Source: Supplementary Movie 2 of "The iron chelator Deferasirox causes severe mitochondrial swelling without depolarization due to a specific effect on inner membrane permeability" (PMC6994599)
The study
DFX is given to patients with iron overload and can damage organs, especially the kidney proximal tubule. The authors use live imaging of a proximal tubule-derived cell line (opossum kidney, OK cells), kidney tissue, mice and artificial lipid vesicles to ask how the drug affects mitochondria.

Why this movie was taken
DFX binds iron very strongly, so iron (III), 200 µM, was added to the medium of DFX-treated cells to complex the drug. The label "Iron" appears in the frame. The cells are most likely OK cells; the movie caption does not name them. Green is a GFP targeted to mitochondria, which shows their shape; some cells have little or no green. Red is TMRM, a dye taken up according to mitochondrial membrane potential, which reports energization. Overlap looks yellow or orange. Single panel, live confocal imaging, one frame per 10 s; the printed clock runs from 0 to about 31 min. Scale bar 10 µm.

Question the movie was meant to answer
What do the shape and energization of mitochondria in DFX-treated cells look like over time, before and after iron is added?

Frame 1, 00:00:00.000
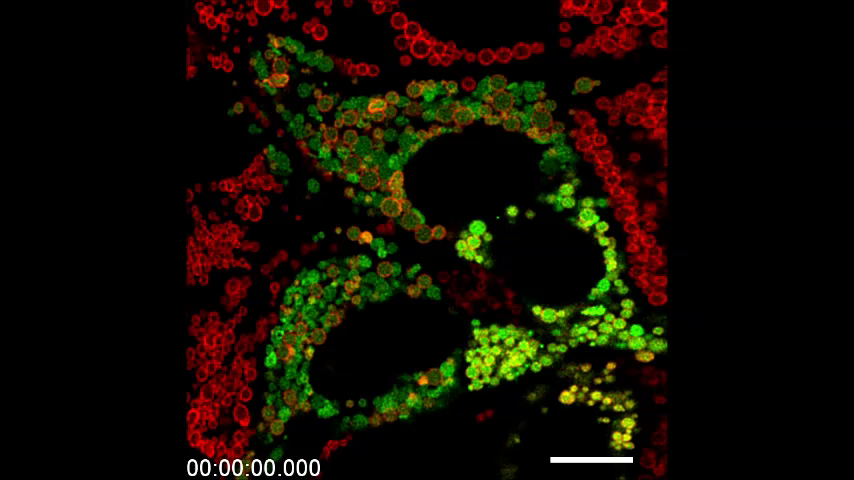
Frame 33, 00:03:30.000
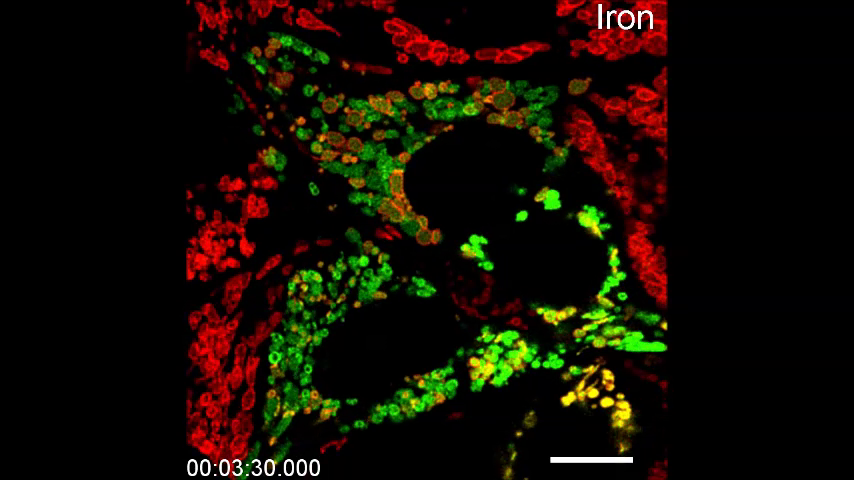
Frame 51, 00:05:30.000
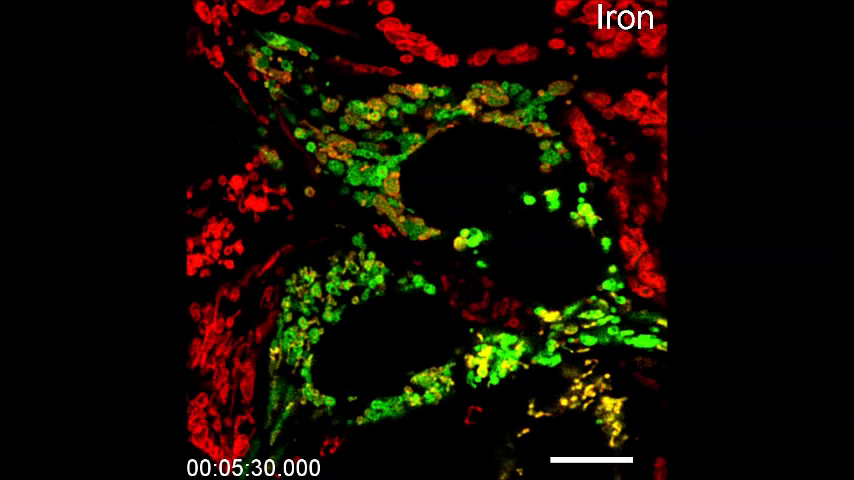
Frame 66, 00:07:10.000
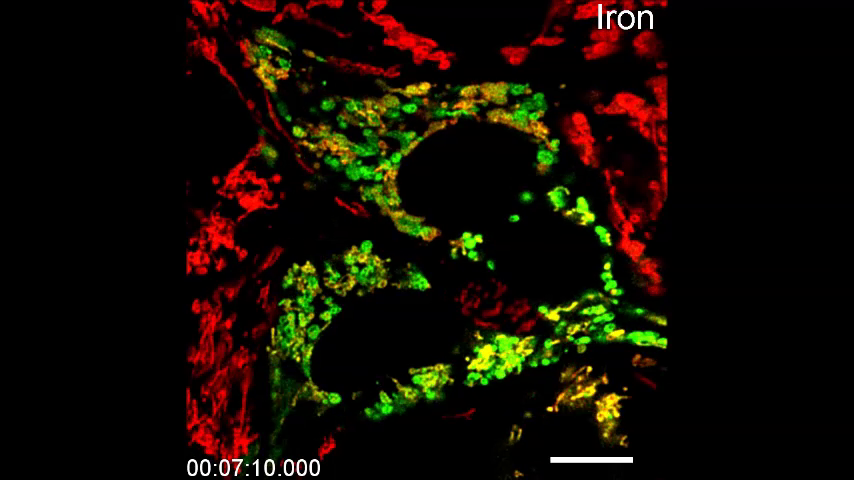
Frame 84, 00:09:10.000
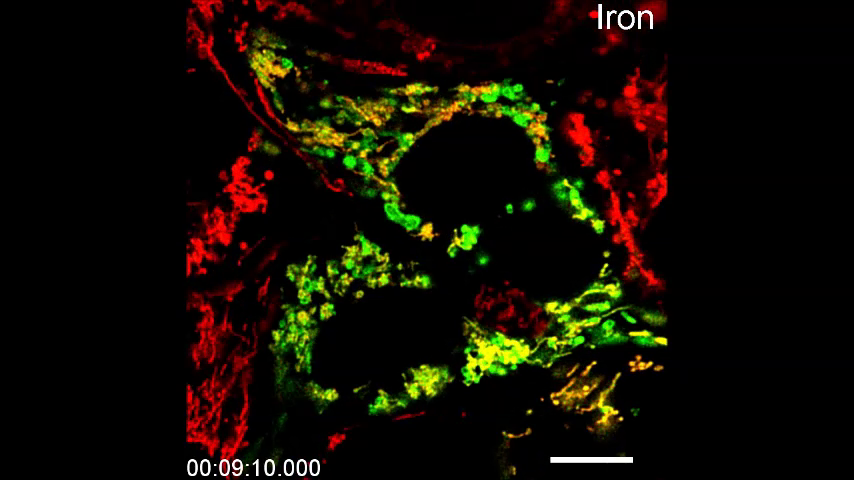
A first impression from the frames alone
Swollen spheres lie in bead-like rows and become continuous cables along the same rows, suggesting pearling rather than complete fission. At the start, several GFP-negative cells hold touching spheres in ordered rows. These rows become partly continuous bodies within a few minutes, and the narrow process later holds long, parallel threads. If spheres remained joined by unresolved necks, swelling would have pearled existing tubules and removing the cause would restore them without new fusion. That would explain how long threads return so fast. Tension or osmotic pearling of membrane tubes is known in principle. Its role here is inferred, and rapid fusion of neighbours is the alternative.

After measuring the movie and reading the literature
Rows of swollen mitochondria elongate bead by bead
When iron removes the drug, at least one resolved row of ball-shaped swollen mitochondria behaves as separate neighbours that each lengthen, and not as one pinched tube: one ball briefly lost its voltage dye while the balls touching it stayed bright.

The experiments that would decide this (photobleaching between beads, 3D electron microscopy, fusion-deficient cells) cannot be run here, so the conclusion rests on one natural event and on wall tracking.

Kidney cells given deferasirox carry mitochondria swollen into spheres. Some lie in rows, and after iron binds the drug, elongated mitochondria appear along the same rows. The first reader proposed pearls on an unbroken tube. The rows and the elongation are real. Fully continuous cables are not established.

I examined four rows. In two, walls between beads stay visible to about 220-240 s while the beads elongate. In one, at lower left, two beads with a dark gap between them come into contact and then look like one long body, which suggests fusion or optical merging. One is unreadable. In the clearest row, 3 of 3 walls persist securely to 180-200 s and bodies then slip alongside each other. Wall contrast afterwards falls from about 2.3 at 160 s to 1.0-1.5 at 300 s, so later fusion is not excluded. One of its four beads is followed as its own elongated body, about 5 um long. By membrane area a 1.6-1.7 um sphere suffices for a 4-7 um rod (inference).

The best evidence is electrical. At 140 s that bead's TMRM falls by 47% (87.6, SD 3.6, to 46.2) and nearly recovers by 150 s; neither of its two touching neighbours falls. An open neck should share voltage, so I infer separate inner membranes there. It is one event in one bead, in one plane and without a matrix label. The next-but-one bead dips about 10% in the same frame, and a brief focus loss is possible. The outer membrane is untested.

In Movie 1, the one drug-treated row I followed shows beads shifting and separating; dumb-bell bodies elsewhere in that movie go the other way. No other movie contains iron.

The narrow process stays open. Its beads blur around iron addition, and a node-bearing rod emerges after about 150 s; its uninterrupted run is 4.8 um at 240 s and 11.3 um at 480 s, with a dip to 6.3 um at 400 s. Sliding, fusion, packing and pearling all remain possible.

The paper reports the reversal with whole-field stills (Fig. 6c); I found nothing on bead connection. The nearest precedent is fission-free rounding of single mitochondria under CCCP. A pearling review warns that beading or swelling alone does not show pearling. What is left is modest: in one row, neighbouring spheres look electrically separate and lengthen individually on recovery.

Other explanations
1) Pearling on one continuous inner membrane (first reader): about 8% upper row, about 25% narrow process. For: ordered rows, same track, thread longer than the ~2.5 um one ~1 um bead's area could give (inference); dumb-bell bodies in Movie 1. Against: lone-bead dip, persisting walls, rearranging beads, and a visible dark gap between the lower-left beads before they appear joined.
2) Inner membranes divided, outer membrane still shared: about 12% upper row. For: TMRM does not report it. Against: oblique sliding and bead A separating.
3) Rapid fusion of neighbours: about 15% upper row after 200 s; about 40% lower-left pair and narrow process. For: lower-left pair goes from gap to contact to one body; threads lengthen; the paper notes frequent fusion in control cells. Against: swollen mitochondria are described there as relatively static; no wall was unambiguously seen to dissolve.
4) Optical merging and focus: almost certainly contributes. Lumens narrow towards the resolution limit, TMRM brightens, focus changes near 20 s. It can explain the falling wall contrast and the apparent merging without any fusion.
5) Threads sliding into the process from outside the plane: about 25% there; kymograph nodes drift along the track.

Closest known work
NEAREST: PMC5762872 (opened, passages): under CCCP, single tubular mitochondria shorten into globules without fission or fusion. Same: one tube, one globule. Differs: depolarised and inward direction; no recovery found in the passages read. LEFT AS NEW: a view of the return direction in still-energised mitochondria, resolved for one row, with one electrical-separation event.
PMC6994599 (source, opened): reports the reversal, not bead connection.
PMC4655370 (opened, passages): uses voltage flickers to delimit electrically discrete mitochondria in clusters; same logic, no swelling.
PMC13627768 (opened, passages; review): pearling needs periodic beading with a continuous contour; beading or swelling alone is insufficient. It cites studies by Sturm and by Landoni, which I did not open.
PMC11853634 (search abstract only): pearl-necklace mitochondria from phototoxicity.
PMC5880956 (opened by keyword, no match): MitoQ swelling in kidney.

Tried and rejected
Automated search for lone dips: a 9 px window at 186 sites gave 29 candidates but missed bead A at its threshold, so it failed its positive control; most of the inspected candidates looked like motion. A 6 px disc at 95 GFP-negative sites (bead A added by hand) gave 8 hits at 5 sites; only bead A is used, the others are edge, moving or crowded objects, and no rate is claimed. Rim diameter of bead B failed (8 px). Bead A area and length are contaminated by neighbours before 220 s and clipped at 390 s. Half-height widths jump for all beads in some frames (A 9 px at 110 s, C 9-13 px), so they are a rough check only. Movie 1 sphere detection is a guide only and its scale bar was not found. My first statement that walls simply brighten was one-sided: contrast falls.

